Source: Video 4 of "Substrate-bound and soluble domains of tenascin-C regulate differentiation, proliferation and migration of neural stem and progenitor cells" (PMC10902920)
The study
The authors present pieces of the extracellular matrix protein tenascin-C (fibronectin type III domains A1D, CD, A124BCD or 78, each fused to a human IgG Fc fragment) to mouse neural stem/progenitor cells, as a coating on the dish or dissolved in the medium, and examine differentiation, proliferation and migration.

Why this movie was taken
It is the example for coated A124BCD, the six alternatively spliced domains together. Cells from embryonic day 13 NMRI mouse cortex, grown as neurospheres and dissociated, were plated on poly-L-ornithine plus the domain (25 µg/ml), with EGF, FGF2 and heparin to keep proliferation conditions. Single panel, greyscale transmitted light. Green is not fluorescence: it is the path of a tracked cell, drawn with ImageJ Manual Tracking. Filming began about 2 h after seeding, one picture every 6 min for 96 h. Tracking used 0.645 µm per pixel; whether this holds for this file is unsure. No scale bar or clock.

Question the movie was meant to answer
How does a cell on this coating move over four days, and how far does it travel?

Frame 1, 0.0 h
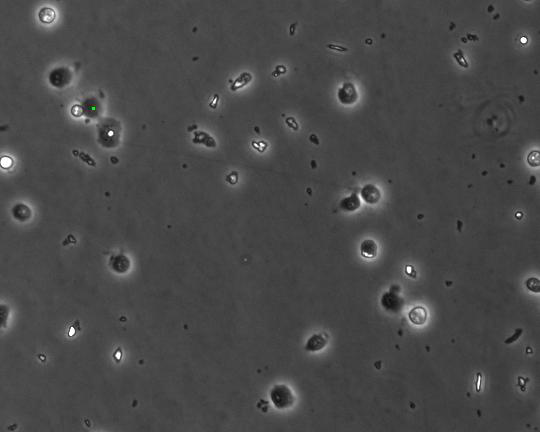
These are neural stem/progenitor cells from embryonic mouse cortex, mostly radial glia-like cells that have lost their neighbours and the ventricular scaffold on dissociation. EGF and FGF2, with heparin supporting FGF receptor binding, keep them dividing rather than differentiating. Poly-L-ornithine holds their negatively charged surfaces electrostatically, while the A124BCD domains supply the alternatively spliced part of tenascin-C, a matrix glycoprotein of the stem cell niche. To migrate, a cell must extend a process, grip with it, pull its body forward by actomyosin contraction and release its rear. The experiment asks whether this coating lets a cell do that persistently, or whether it stays near where it landed; one movie can illustrate this but, without a control, cannot isolate the domain's effect.

About two hours after seeding, the cells are still in early adhesion. They lie sparse, mostly single or in pairs, with compact, rounded bodies and no long processes. Many are already phase-dark, so they have probably begun to settle and flatten, whereas a few refractile spheres are probably loosely attached or dying. The tracked cell is round and unpolarised, touching a small bright sphere and lying beside a broader, flatter cell. Its track is only a starting point, so motility cannot yet be judged.

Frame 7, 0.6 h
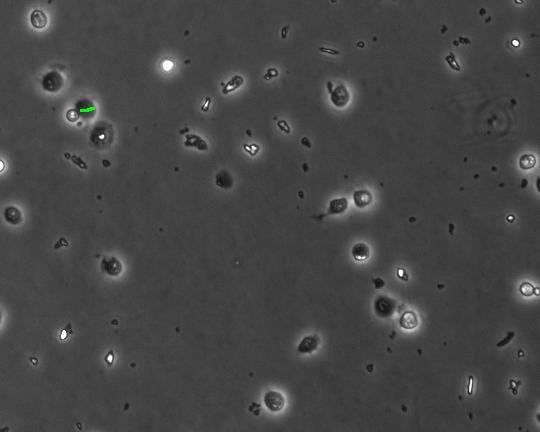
The cells are moving from passive attachment to active probing of the coating, but few have started to migrate. In the central pair, one cell has polarised: it pushes out a tapered process on the side facing away from its partner, and the gap between them widens slightly. That process probably grows by actin assembly, later stabilised by microtubules, and its adhesions may let the cell begin pulling away. Another cell above them carries only a short protrusion. A small refractile body to their left loses its refractility within about ten minutes, swells into a dark, featureless disc, and by 0.6 h is already paling around a denser lump. That sequence fits a damaged cell whose membrane has failed, so its broadening is lysis, not spreading.

The tracked cell remains rounded, without a clear process, still touching its bright sphere. Its short track is not evidence of migration: nearby debris shifts the same way by a comparable amount, so most of this path is field drift, which could inflate total path length. The bright sphere newly arrived above is probably a loose cell, suggesting settling continues.

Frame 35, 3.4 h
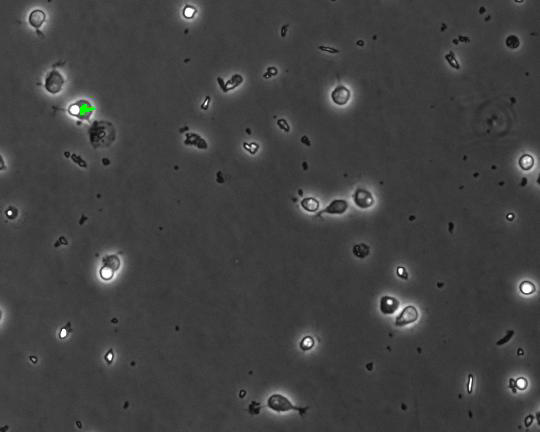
The survivors are building polarity before they move, while other cells die, probably from dissociation injury. The cell near the lower edge shows this best: it goes from round to teardrop over about an hour and a half and extends a process with a small, spread tip, yet its body advances little. Its leading process has probably gripped, but traction has not yet pulled the body far. In the centre, a bright round cell appears beside the polarised one by 0.8 h, probably landing from the medium. It then grows fine protrusions and separates. A second bright cell arrives the same way at 3.0 h, on top of the grey left-hand cell, and the two stay together; settling therefore continues and already builds mixed pairs.

The swollen dark cell left of the central pair fades to a small remnant by about 1.4 h, completing its lysis. Others shrink into granular bodies, probably also dead.

The tracked cell puts out a short-lived process on one side, then another on the opposite side, but its path stays a tight knot. It is exploring without committing to a direction.

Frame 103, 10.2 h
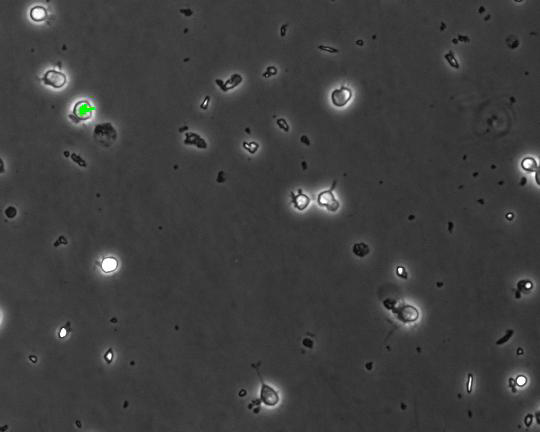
The surviving cells can polarise but cannot yet hold one direction, so their traction cancels out. By 4.5 h the tracked cell throws out a long process past the dark body beside it, then withdraws it and is round again by 5.7 h. Its track remains a knot. Probably the adhesions at the tip fail to mature, or contractility outweighs grip, so the process collapses instead of pulling the body forward.

The lower cell also rounds up, re-extends on the same side, then builds a longer process on nearly the opposite side by 9.1 h, with only a small shift of its body. The process I called leading was therefore provisional.

Death continues. In the central trio, the right-hand cell darkens by 6.8 h and is no longer distinct by 10.2 h; its remnant may cling to its neighbour. The dark cell of the lower-right pair condenses, then collapses between 9.1 and 10.2 h, leaving a faint ghost that suggests lysis. I see no clear division.

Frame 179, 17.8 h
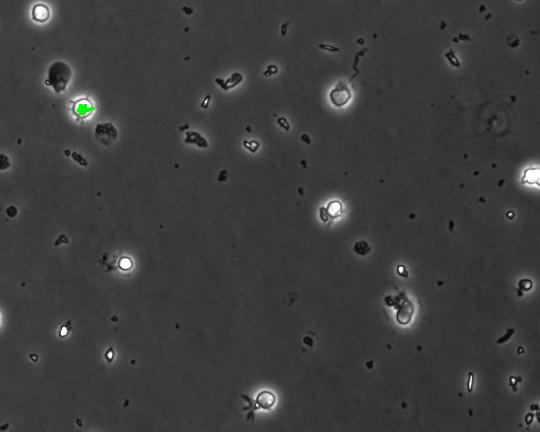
The cells keep switching processes instead of travelling, and death is now removing their partners. The tracked cell joins its upper neighbour through a short bridge by 11.8 h and stays linked for over five hours, yet it remains round with fine spikes and its path is still a knot, so contact outlasts any hold on the coating. The neighbour shrinks to an intensely refractile body at 17.0 to 17.6 h and is dark, swollen and granular by 17.8 h, so its membrane probably fails within minutes. The lower cell withdraws its long process by 14 h and is round again. Beside the upper-right cell, a corkscrew-shaped strand is present at full length by 16.2 h, absent at 16.0 h, and then points a different way every few minutes. Similar strands drift loose at 13.4 and 16.0 h, so this one is probably debris caught by the cell rather than a process it grew.

The central pair meets by about 11 h. One partner rounds into a small bright sphere, then darkens between 13.0 and 13.2 h, leaving dark and hollow lobes clinging to the bright survivor, probably its fragments and those of an earlier casualty. The left-hand pair, together since 3.0 h, tumbles over itself, so its single and two-lobed outlines are two cells and not a division. One member breaks into dark fragments between 16.8 and 17.2 h, leaving a smaller bright sphere.

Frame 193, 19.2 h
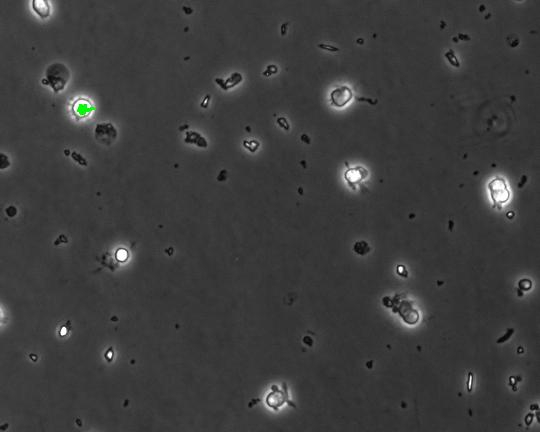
Some cells now change place, but the tracked cell does not: it keeps its short spikes and its path stays a knot. The central bright cell moves about two body-widths while nearby debris holds still, so drift is not the cause. It extends no long leading process. A hollow lobe and a dark lump travel with it and shift around its body, but each keeps its form for more than an hour. True blebs cycle in about a minute (PMC4632591), so these are more likely fragments of dead partners stuck to its surface. It may crawl on its short spikes, or it may be weakly attached and partly rolling.

The upper-right cell's corkscrew strand swings around a nearly stationary body within minutes and keeps its own waves, as a passive strand held at one end would. It exerts no visible pull. The lower cell again replaces its processes and shifts only slightly.

A bright group enters at the right edge. Two similar, touching spheres can already be told apart at the edge by 18.2 h, before the group is fully in view, so it most likely arrives as a pair and no division is seen. The tracked cell's upper neighbour pales around a dark remnant, supporting lysis.

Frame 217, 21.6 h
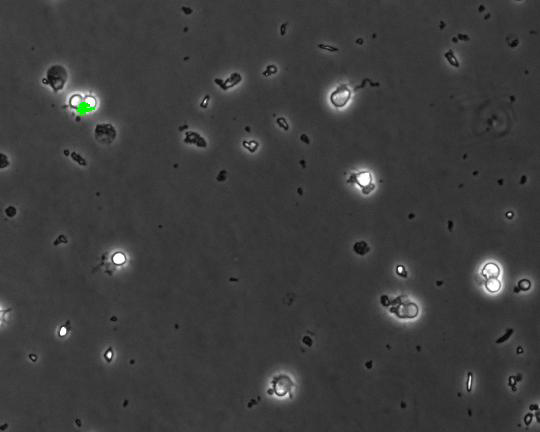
The tracked cell divides, the first clear division here, showing that at least one survivor remains able to proliferate in EGF and FGF2. It is one round body at 19.6 h, two joined bodies pulling apart at 20.0 h, and two similar touching spheres by 20.4 h. No other bright cell approaches. The cleavage furrow was probably closed by an actomyosin ring, but chromosomes are not visible. Its final rounding was probably mitotic; its fine spikes appeared too early to be only mitotic retraction fibres. The daughters stay together and the track remains a knot, so division adds cells without dispersing them.

The right-hand pair is far more mobile, turning and reshaping its protrusions before shifting several cell diameters between 21.2 and 21.6 h while debris holds still. Crawling with brief, weak grip may contribute, but so fast a move also suggests rolling or partial detachment. The central cell wanders back and forth, with little net gain; the lower cell tapers, then rounds again.

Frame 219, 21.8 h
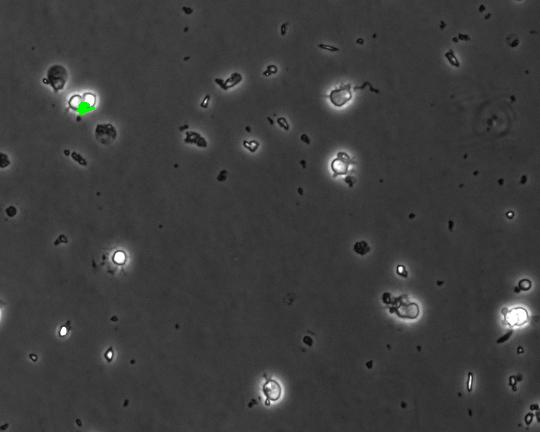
The fastest displacement again comes from rounded cells without long processes. In about 12 minutes the right-hand pair moves more than two body diameters, past a neighbouring small cell and up to a dark rod, while both stay put. That is very fast for traction-driven crawling in neural progenitors, so rolling or drifting on weak attachments remains more likely. Its two spheres now merge into one bright outline with a small side lobe; they may be pressed together or overlapping, so this need not be fusion.

The central cell also shifts, by over one body width. Its hollow lobe and dark clump change sides together without changing form, so the whole assembly probably turns, carrying fragments of dead cells rather than extending new blebs. The lower cell moves less than a body width and becomes oval, with short protrusions at opposite ends, so its polarity is still unsettled.

The tracked cell's daughters stay touching and round, barely shifting. They have not yet spread or separated, so their division has still not led to dispersal.

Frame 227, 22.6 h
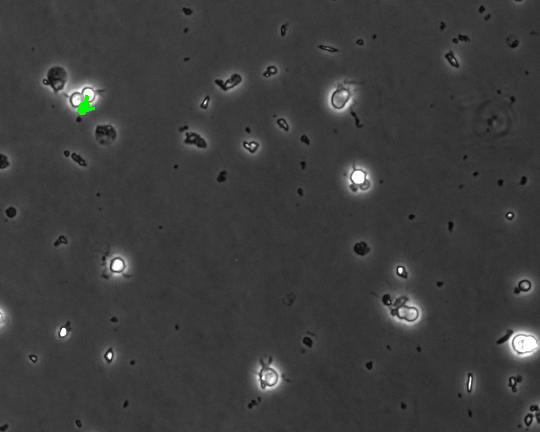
The tracked cell's daughters are beginning to probe the coating again after mitosis. They are still rounded and touching, but by 22.6 h the right-hand daughter has a fine process pointing away from its sister, and the other has a shorter spike on its outer side. Protrusion has probably resumed before the adhesions are strong enough to separate them; the track adds only a short spur.

The right-hand pair looks like one refractile body until 22.2 h, then two distinct spheres by 22.4 h. As it entered as two, overlap explains the merging and no division is needed. The pair crosses over the dark rod, which reappears in place, so these cells probably ride loosely above the coating. The central cell rounds and brightens as its clinging lobes swap sides within minutes, favouring rotation on a weak attachment.

The upper-right cell's corkscrew strand swings downward while its body holds, again as a passive strand would. The lower cell shifts less than a body width, leaves its nearby debris behind, and sprouts several short processes, so it moves without settled polarity.

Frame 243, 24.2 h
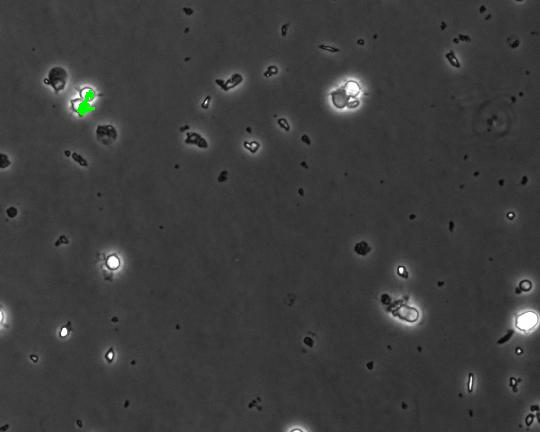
Contact between unrelated cells is now being remade by the loosely attached cells, while the two new daughters stay put. The central bright cell wanders until about 23.4 h, then covers roughly three body widths by 23.7 h, and by about 24.0 h it lies against the upper-right cell. It remains there at 24.2 h, so they probably adhere, perhaps through cadherins; this is aggregation, not division. The corkscrew strand beside the host disappears from view as the newcomer docks, either covered or knocked loose.

The lower cell now travels too, changing direction before reaching the lower edge with short processes but no lasting leader. Debris holds still, so its earlier anchorage has weakened; rolling or brief grip are both possible. The right-hand pair again shows separate lobes before appearing as one body, consistent with tumbling overlap.

The tracked cell's daughters remain touching, reorienting slightly with short spikes. The track now reaches onto the upper daughter, so part of this added path probably reflects which daughter was followed, not migration.

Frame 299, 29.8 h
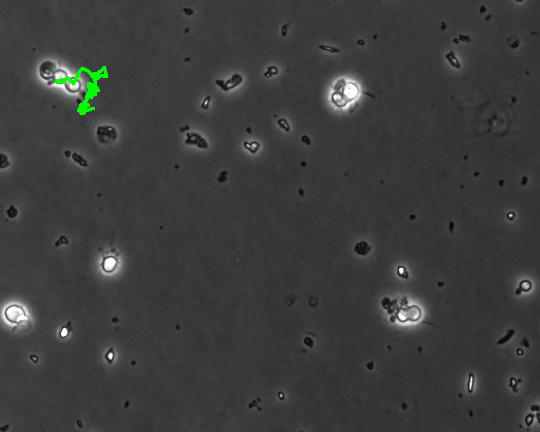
The tracked cell's daughters now change place as a pair, the first real displacement of this lineage. Until about 27 h they mostly reorient in place. By 28.0 h the followed upper daughter has a tapered outer end, and its track makes a short excursion away from the dark neighbour. It then reverses. Between 28.8 and 29.8 h the followed daughter travels two to three of its own widths until it touches the neighbour, while its sister shifts by about one, so the pair largely swings around its trailing member and leaves a small dark fragment behind. Most debris holds still, so drift is not the cause. Sister adhesion, probably cadherin-based, outlasts their weak grip on the coating; traction by the leading daughter or a passive pivot could both do this. The neighbour also shifts and looks rounder, probably a dead cell pushed or pulled by contact.

The left-hand bright cell keeps short spikes among the dark fragments of its dead partner, yet barely moves: protrusion still does not produce travel. The upper-right aggregate rearranges but stays together for over five hours, with the hollow lobe still attached, supporting adhesion. The lower cell and right-hand pair leave the field.

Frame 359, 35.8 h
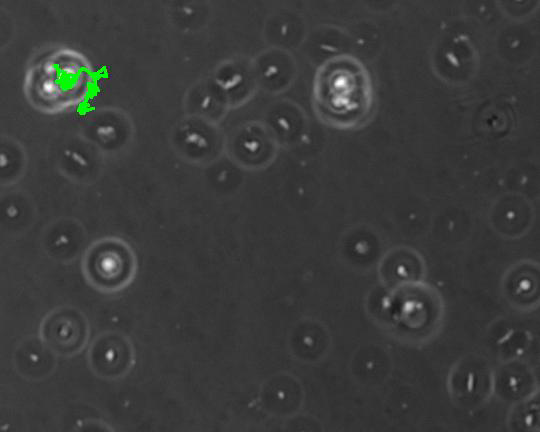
The tracked lineage stops travelling once it reaches its dark neighbour: the sisters keep reorienting against it with short spikes, and the track thickens into a new knot. Their earlier shift was therefore a brief relocation, not the start of persistent migration, and cell contact probably now holds them better than the coating does.

A large bright cell or small group lingers at the left edge, lies well inside the field at 33.8 h, and is against the tracked sisters by 34.0 h. It covers several body widths in each of these two 12-minute steps, roughly 70 µm at the uncertain scale. That is far too fast for crawling, so it was almost certainly carried or rolling and then stuck. Until 35.6 h it swings around the sisters, who are dragged with it, so some track added here is passive.

The two-lobed cell beside the lower-right dark clump becomes a single oval at 32.8 h, then dark and granular by 33.8 h, suggesting swelling and lysis. The upper-right aggregate rearranges but holds, and the left-hand cell still replaces short processes without travelling. Focus is lost at 35.8 h, so spikes and viability cannot be judged there.

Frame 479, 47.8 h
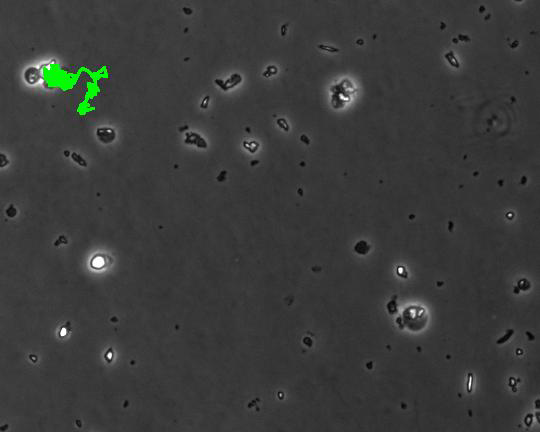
The culture is now losing its last viable cells, and death reaches the tracked cluster itself. The large newcomer stays conspicuous until about 36.4 h and is hidden or gone by 36.8 h. A bright, spiked member, probably a sister, remains beside the dark neighbour until 38.2 h. At 38.4 h only dark bodies and a fading ghost lie there, which suggests that at least one member has lysed. A bright-rimmed cell is exposed again by 39.2 h, so the cluster is not all dead.

That cluster stays active: grey, rounded bodies swing from one side of it to another while debris holds still, and the track only thickens its knot. At least one living member is probably pulling dead or dying companions around, but the track hides which sister survives. I see no clear division.

In the upper-right aggregate the bright member goes dark between 39.2 and 39.4 h and its larger host by 40.8 h. The granular remnant then stops changing; contact did not protect them. The swollen lower-right cell likewise stays fixed, supporting its earlier lysis.

The left-hand cell remains bright, while a dark tuft on its flank, either a ruffle or clinging fragments, moves around it. Its body shifts less than its own width, so there is still no productive traction.

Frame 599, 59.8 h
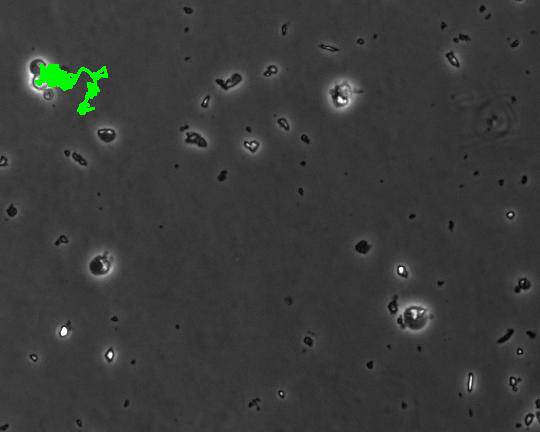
The left-hand cell now dies, leaving the tracked cluster as the only one still clearly active. It is still a bright sphere at 50.0 h, deforms at 50.2 h, and loses its refractility over the next hour until it is dark and granular by about 51.4 h. A smooth dark lobe then swells from one side while the body stays in place. Lost refractility followed by swelling suggests that the membrane failed. The tuft on its flank outlasts the death, so it was probably clinging fragments at least in part. This cell had outlived its partner by about 33 hours without gaining lasting traction.

In the tracked cluster, grey rounded bodies still change position around a bright member, while nearby debris holds still. Two lie on its outer side from the start, and a third shows beyond the track at 49.8 h and again at 51.0 h, probably emerging from beneath it rather than arising by division. The lower body alternates between dark and pale within an hour or two, so its appearance reports turning or focus rather than steady decay. The track gains only about half a body width on its outer side, so the living member probably tugs at its companions without dispersing. The other remnants show only minor changes, consistent with slow breakdown.

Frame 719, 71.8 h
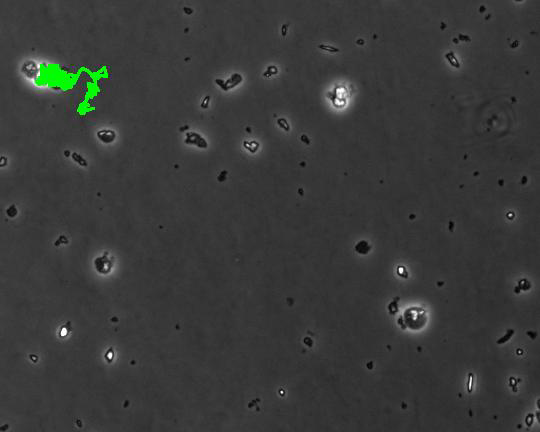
Dead cells are now breaking down further, while the tracked cluster keeps moving within itself without travelling. The left-hand dead cell loses its smooth dark lobe abruptly, between 61.0 and 61.2 h, leaving a granular remnant. A swollen, fluid-filled bleb has probably burst, as expected of late necrosis after membrane failure. In the tracked cluster, the upper grey companion is smooth at 59.8 h and stays granular from about 62 h; it may have ruptured in the same way, but it had looked mottled briefly before, so turning could contribute.

The cluster's lower grey body darkens again by 60.4 h, then swings around the bright member, disappearing partly under the track and re-emerging while debris holds still. The bright member is probably still alive and contractile, tugging on bodies stuck to it, although the track hides most of it. The track gains almost nothing, and I see no clear division.

The upper-right remnant becomes more refractile at its core. The thin strand on its outer side swings and bends by 69.8 h and is fainter at 71.8 h, so it is probably a floppy fragment held at one end.

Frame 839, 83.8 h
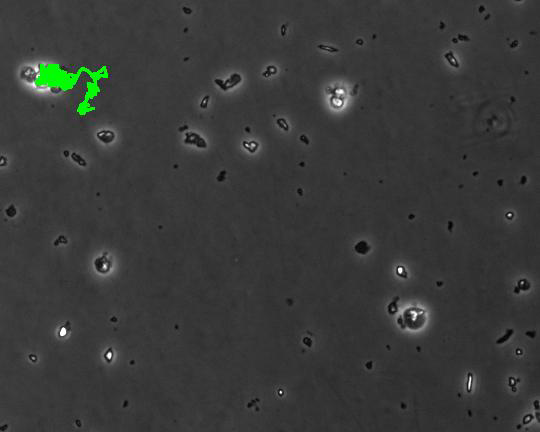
The tracked cluster keeps rearranging without travelling, so any survivor is held by its companions rather than migrating on the coating. A smooth, bright-rimmed body emerges beside the granular companion by 73.8 h and stays visible until about 79.8 h. By 81.8 h the companion has shifted lower and looks more elongated, and less of that rim shows by 83.8 h. Isolated remnants hold their places apart from a slight shift shared by the whole field, so this is local movement, probably a living cell contracting or turning against bodies stuck to it. Passive settling of dead cells cannot be excluded, because the track hides most of the cluster. The track adds nothing clear, and I see no division.

The upper-right remnant reorganises: its bright core changes shape between 79.8 and 81.8 h, probably as decaying adhesions let its parts slip. The dark strand on its outer flank lies there through most of the interval, changing angle and darkness, so it remains loosely tethered rather than newly shed. The other dead cells barely change, as expected once their membranes have failed.

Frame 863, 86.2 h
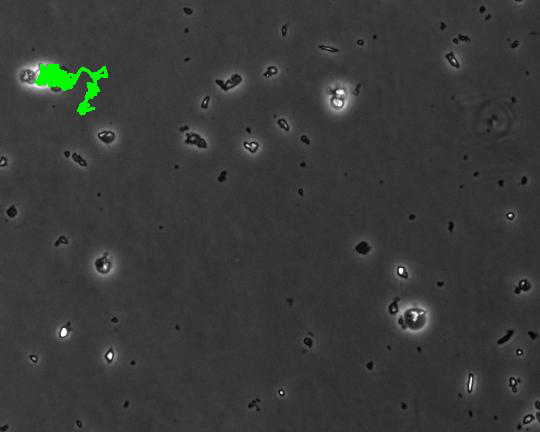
The tracked cluster is still being worked from within: a smooth, bright-rimmed body bulges out between the granular companion and the track by 84.2 h, is largely covered again over the next hour, and partly re-emerges around 85.8 h. The granular companion shifts with it, lying farthest out at 84.2 h and tucked back against the cluster by 86.2 h, while isolated remnants keep their places. Passive settling should run mostly one way, so this back-and-forth weakens that alternative and favours at least one living cell, probably using cortical actomyosin to shift or bleb against bodies stuck to it. None of this becomes travel, and the track gains nothing clear. I see no division, although the track could hide one.

The dead cells elsewhere do not visibly change. The fragment beside the upper-right remnant stays close to it, so it is probably still tethered or stuck to the coating rather than floating past.

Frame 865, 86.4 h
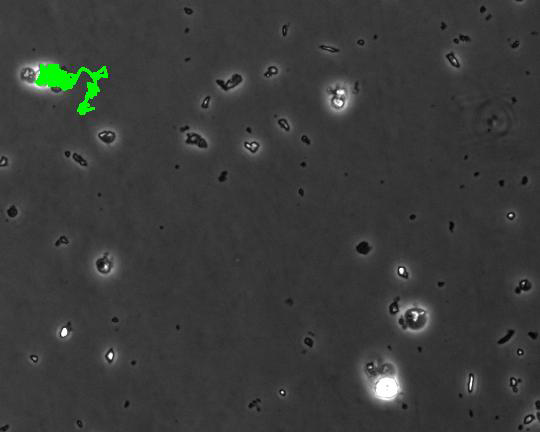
A loosely attached cell group reaches the nearly empty field from outside, so some cells beyond this view may still be intact after 86 hours. Part of a similar group shows at the lower edge, near the bright rod, at 86.0 h and is out of view at 86.2 h. By 86.4 h a group lies below the large dead lower-right cell, several body widths from where that edge group was. It consists of a very bright, smooth sphere with at least one paler, rounded body against it. No nearby cell could have divided or swollen to produce it, and crawling that fast is implausible, so it probably rolled or floated in. The sphere's high refractility suggests an intact membrane, though that is not proof of viability; its paler partner is probably degenerating. The dark, bright-centred spot on the group's flank matches debris already there, so it is not another arriving cell.

The tracked cluster and fixed remnants show no clear change, so this arrival says nothing about sustained traction on the coating.

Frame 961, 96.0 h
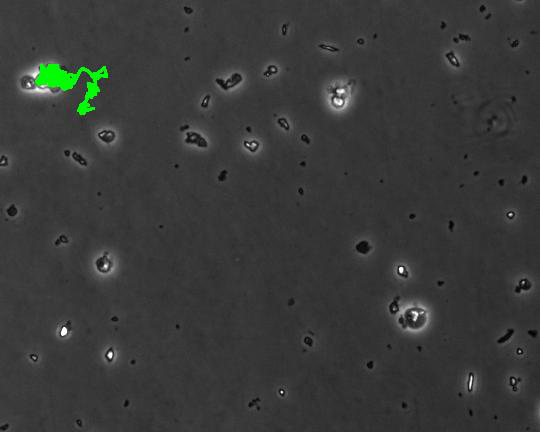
The tracked lineage ends the four days confined to its cluster, having travelled only a few body widths, mostly during the brief pair movement near 28 to 30 h. The cluster is still being worked: a small lower grey body bulges out at 87.2 to 88.0 h and recedes, and the granular companion lies far out beside an exposed bright rim at 89.6 h, then swings about half a body width downward by 90.0 h. Smaller back-and-forth continues to the end while isolated remnants stay fixed. That favours at least one living, pulling cell over dead bodies settling, but the track hides which sister, if any, survives. Protrusion and one division therefore never became persistent migration; without a control, this cannot be blamed on A124BCD.

The visiting bright group is out of view at 87.0 h, then returns to the lower edge at 87.2, 89.0 to 89.4 and 90.2 to 90.6 h, changing place by several body widths between pictures. It sits on loose debris at the lower right at 89.4 h, and that debris is gone at 89.6 h, so the group probably picked it up. It had not anchored, supporting rolling or floating on a coating that holds it poorly. A bright halo persists just beyond the right edge afterwards, perhaps the same group.

The upper-right remnant's fragment changes position but stays close, supporting a tether. Other dead cells are unchanged.

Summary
Dissociated embryonic cortical progenitors must polarise, grip the coating and pull to migrate; here protrusion rarely led to sustained travel. During the first 19 h, cells extend and withdraw processes on changing sides while many die, probably from dissociation injury; typically a cell shrinks to a bright sphere, then darkens within minutes. The tracked cell stays almost in place, linked to a neighbour until that cell dies, then divides at about 20 h, showing that it can still proliferate in EGF and FGF2. Its daughters remain touching and make their main move at about 28 to 30 h: one swings two to three of its own widths around the other, ending against a dark, probably dead neighbour. From then on the lineage mostly rearranges within that cluster; a large bright body joins it at 34.0 h, and a bright member, probably a sister, appears to lyse at 38.4 h. Rounded cells elsewhere shift quickly, probably rolling on weak attachments, and some leave the field. The upper-right aggregate collapses by about 41 h and the left-hand cell by about 51 h. By 96 h most remaining cells are granular remnants. Only the tracked cluster still changes, so at least one living member is likely but not proven.

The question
The movie answers it partly. The tracked cell moves locally and intermittently: its track is a knot at 19.2 h, by 24.2 h it includes a jump onto a daughter, and the main excursion is complete by 29.8 h. The knot then thickens until about 60 h and almost nothing visible is added by 96.0 h. Net displacement is about two to three body widths, or roughly 30 µm if the uncertain scale holds. Total path cannot be read reliably: early field drift, the choice of daughter, passive swinging and repeated clicking within the knot inflate it, and the track hides the cells. In the authors' poly-L-ornithine control example, the tracked cell also keeps to a small knot for about two days, so early immobility is not special to A124BCD. There, and in the A1D and 78 coated examples, long tracks appear once the tracked cell is part of a bright, growing cluster that moves as a whole; here no such cluster forms. With one example each, that difference cannot be assigned to the domain.

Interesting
First, progenitors protrude for days without travelling. Adhesions may fail to mature, or opposing pulls may cancel. In adult subependymal cultures, neuroblasts lacking tenascin-C pause less and cover longer tracks at unchanged speed (PMC9013340), so a restraining effect is plausible but untested here. I am confident of the uncoupling, not the cause. Imaging labelled paxillin and F-actin, with traction-force measurements, on A124BCD, Fc alone and poly-L-ornithine would test this.

Second, the sisters stay together after division and then remain with a probably dead neighbour. Cell contact may outcompete this coating. The persistence is clear, but living adhesion versus sticky debris is unresolved; the central cell also carries lobes for hours that are better read as fragments than as blebs. Blocking N-cadherin, adding DNase to remove sticky DNA, and labelling live and dead cells would separate these.

Third, the fastest movers are rounded and lack long processes. One pair passes over debris that stays in place, the body that joins the tracked cluster covers several body widths in 12 minutes, and a late visiting group comes and goes, apparently carrying off loose debris. Weak attachment with rolling or floating is likely. Gentle flow should move such cells passively, whereas inhibiting myosin should stop active crawlers. If rolling is common, tracking could overestimate migration.

